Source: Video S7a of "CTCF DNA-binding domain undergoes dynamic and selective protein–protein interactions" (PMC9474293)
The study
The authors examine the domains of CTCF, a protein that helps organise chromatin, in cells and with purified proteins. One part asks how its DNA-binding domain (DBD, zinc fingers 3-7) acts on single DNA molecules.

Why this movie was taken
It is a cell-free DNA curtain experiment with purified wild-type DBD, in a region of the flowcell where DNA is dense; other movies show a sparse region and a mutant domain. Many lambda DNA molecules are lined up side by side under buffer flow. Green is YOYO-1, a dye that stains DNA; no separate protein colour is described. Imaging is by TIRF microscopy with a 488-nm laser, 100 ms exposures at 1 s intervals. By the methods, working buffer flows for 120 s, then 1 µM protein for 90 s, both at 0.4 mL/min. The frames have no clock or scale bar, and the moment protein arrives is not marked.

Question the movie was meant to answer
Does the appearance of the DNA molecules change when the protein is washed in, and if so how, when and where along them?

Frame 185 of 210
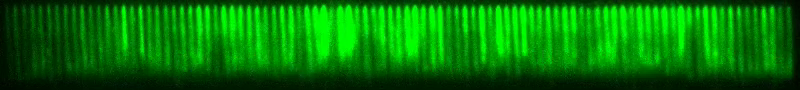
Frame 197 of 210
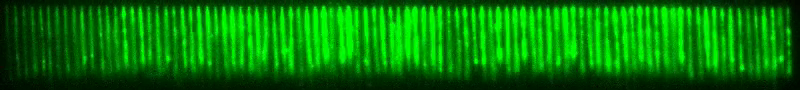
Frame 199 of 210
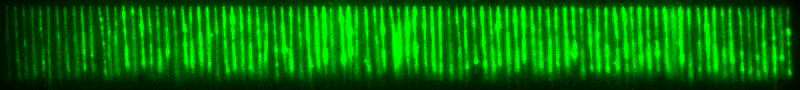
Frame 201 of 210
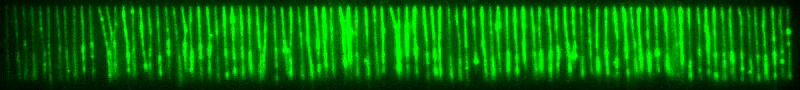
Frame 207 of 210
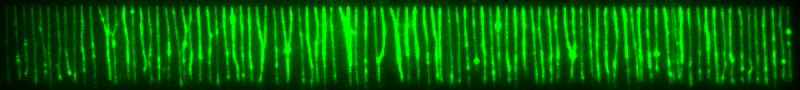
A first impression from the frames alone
Two changes run in opposite directions: foci begin near free ends, then a thinning front sweeps from the tethers downstream. Foci appear first where tension is lowest, but the loss of lane width and haze begins beside the tethers and reaches the free ends several seconds later. One tension-dependent process should not run both ways. Flow itself should cross a lane in well under the several seconds the sweep takes. A possibility the notes did not consider is titration: dense DNA nearest the incoming flow may absorb DBD first, so a saturating binding front would move downstream slowly, while the first scarce protein clusters only slack ends. Zipping from closely spaced tethers or dye displacement are alternatives.

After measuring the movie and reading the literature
DNA lanes clear from tether to free end
When a CTCF fragment reaches one dense row of flow-stretched DNA, the glow between strands clears over about three seconds from the anchored side toward the free ends in 79 of 86 measurable lanes, while the claim that bright spots start at the free ends is not proven.

The tests that would settle cause cannot be run: there is no labelled protein, no concentration or density series, and no independent repeat. One test went against the claim. The earliest bright spots are not shown to favour the free ends.

What is seen is an ordered clearing of the glow between DNA lanes. In 79 of 86 measurable lanes, and 28 of 28 measurable non-overlapping groups of three, the outer part clears after the part near the tether, with a median lag of 2.6 seconds. The first third changes together near frame 198; the change then moves outward at about 10 pixels per second. In unsaturated lanes the median lag is shorter, 1.75 seconds, so clipping may lengthen it. Lane sharpness hardly sweeps, lagging in only 53 of 94 lanes. 'Thinning front' is therefore too strong. Compression blocks exaggerate the edge in single frames, and a simple fall in haze also occurs at the illumination step at frame 158. Only the timing gradient carries weight.

Spots appear about ten seconds earlier. Haze hides spots near tethers, and artificial spots measure how much. Allowing for this, 4 of 5, 5 of 7 and 5 of 8 distal spots at frames 187, 189 and 191 are not an excess. An excess is clear only by frame 196, 21 of 25, when the haze is already changing.

Titration is not supported. Lag does not follow local brightness in 87 overlapping groups or 29 unsaturated lanes, brighter areas clear earlier, and sparse lanes do not clear earlier. These tests are weak, since brightness counts DNA poorly. The sparse movie shares the main movie's brightness fluctuations, so it is not a replicate. The mutant-like movie shows no change.

My preferred reading is that strands gather or become quiet as protein rises, latest where free-end motion is largest. Peaks brighten before haze falls in 36 of 36 unsaturated lanes near tethers and 25 of 30 farther out, lanes merge, and the outer edge moves outward. Mechanism is inferred. Height above the surface and dye loss remain open, and the weak sharpness sweep counts against a literal zipper.

The paper reports shrinkage and end clusters; Fig. 4G-H and Fig. S4 show no front. The nearest paper opened, on HP1a, describes compaction from the free end. What remains new is the timed clearing, in one acquisition.

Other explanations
1. Titration by dense DNA (first reader), about 0.12. For: slow downstream front; a similar protocol says EWS-FLI1 'would cover the first half of Lambda DNA' (PMC10195810). Against: lag does not follow local brightness (rho 0.15, p 0.16, n = 87 overlapping triplets; rho 0.13, p 0.50, n = 29 unsaturated lanes); brighter neighbourhoods clear earlier (rho -0.46 and -0.49); sparse lanes do not clear earlier on the shared clock. Fig. S4B shows a clear wild-type shift only at ratios of 1:4 and above with 0.2 uM probe, not what a tight, depletable binder suggests (inference). Limits: brightness is a poor DNA count, non-significance in 29 lanes is weak, row order in the flow is unknown. The decisive concentration and density series cannot be run.

2. DNA height or straightening in the evanescent layer as drag changes, about 0.18. Fits distal brightening and the outward edge shift; not separable here.

3. YOYO-1 loss or displacement moving downstream, about 0.13. For: mean falls 126 to 96. Against: peaks rise first. No mass balance possible.

4. Lambda's GC-rich half binding first, about 0.08. Fits the synchronous first third; orientation unknown.

5. Compression, clipping or display as the whole cause, about 0.06. Blocks are real, but the timing gradient is smooth and remains in unsaturated lanes.

6. Tension-ordered condensation starting at free ends as the explanation of the first foci: plausible from HP1a work, not demonstrated here.

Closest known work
Nearest: PMC7932698 (opened), HP1a on lambda curtains. Same: YOYO-1 curtains; compaction from the free end, explained by low tension. Differs: labelled HP1a binds uniformly and DNA collapses; no tether-first clearing in the passages read.
PMC4725763 (opened), BsSMC: clusters somewhat biased to the free end, fluctuation grows from the tether, close DNAs crosslinked. No clearing front in the passages read.
PMC10195810 (opened): EWS-FLI1 covers the first half of lambda DNA in a similar set-up; no timing or cause.
PMC11194110 (opened): CTCF zinc fingers cluster on curtains at 10 nM; no such front in the passages read.
Left as new: only the timed tether-to-end clearing of haze, in one acquisition. Larson 2017 and Zhou 2019, cited by the source, were not opened.

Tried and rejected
Thinning (sharpness) front: fails, 53 of 94 lanes. Free-end start of the earliest foci: not beyond detection bias. Level edges as the front: compression blocks. Valley fall alone as a marker: also positive across the frame-158 step, 88 of 94. Overlapping triplets as independent lanes: replaced. Distal count 5 of 11 at frame 191: my binning error, corrected in a check. Sparse movie as replicate, and its front fit: rejected. Mass balance: not attempted because of clipping. Checks failed on code errors.

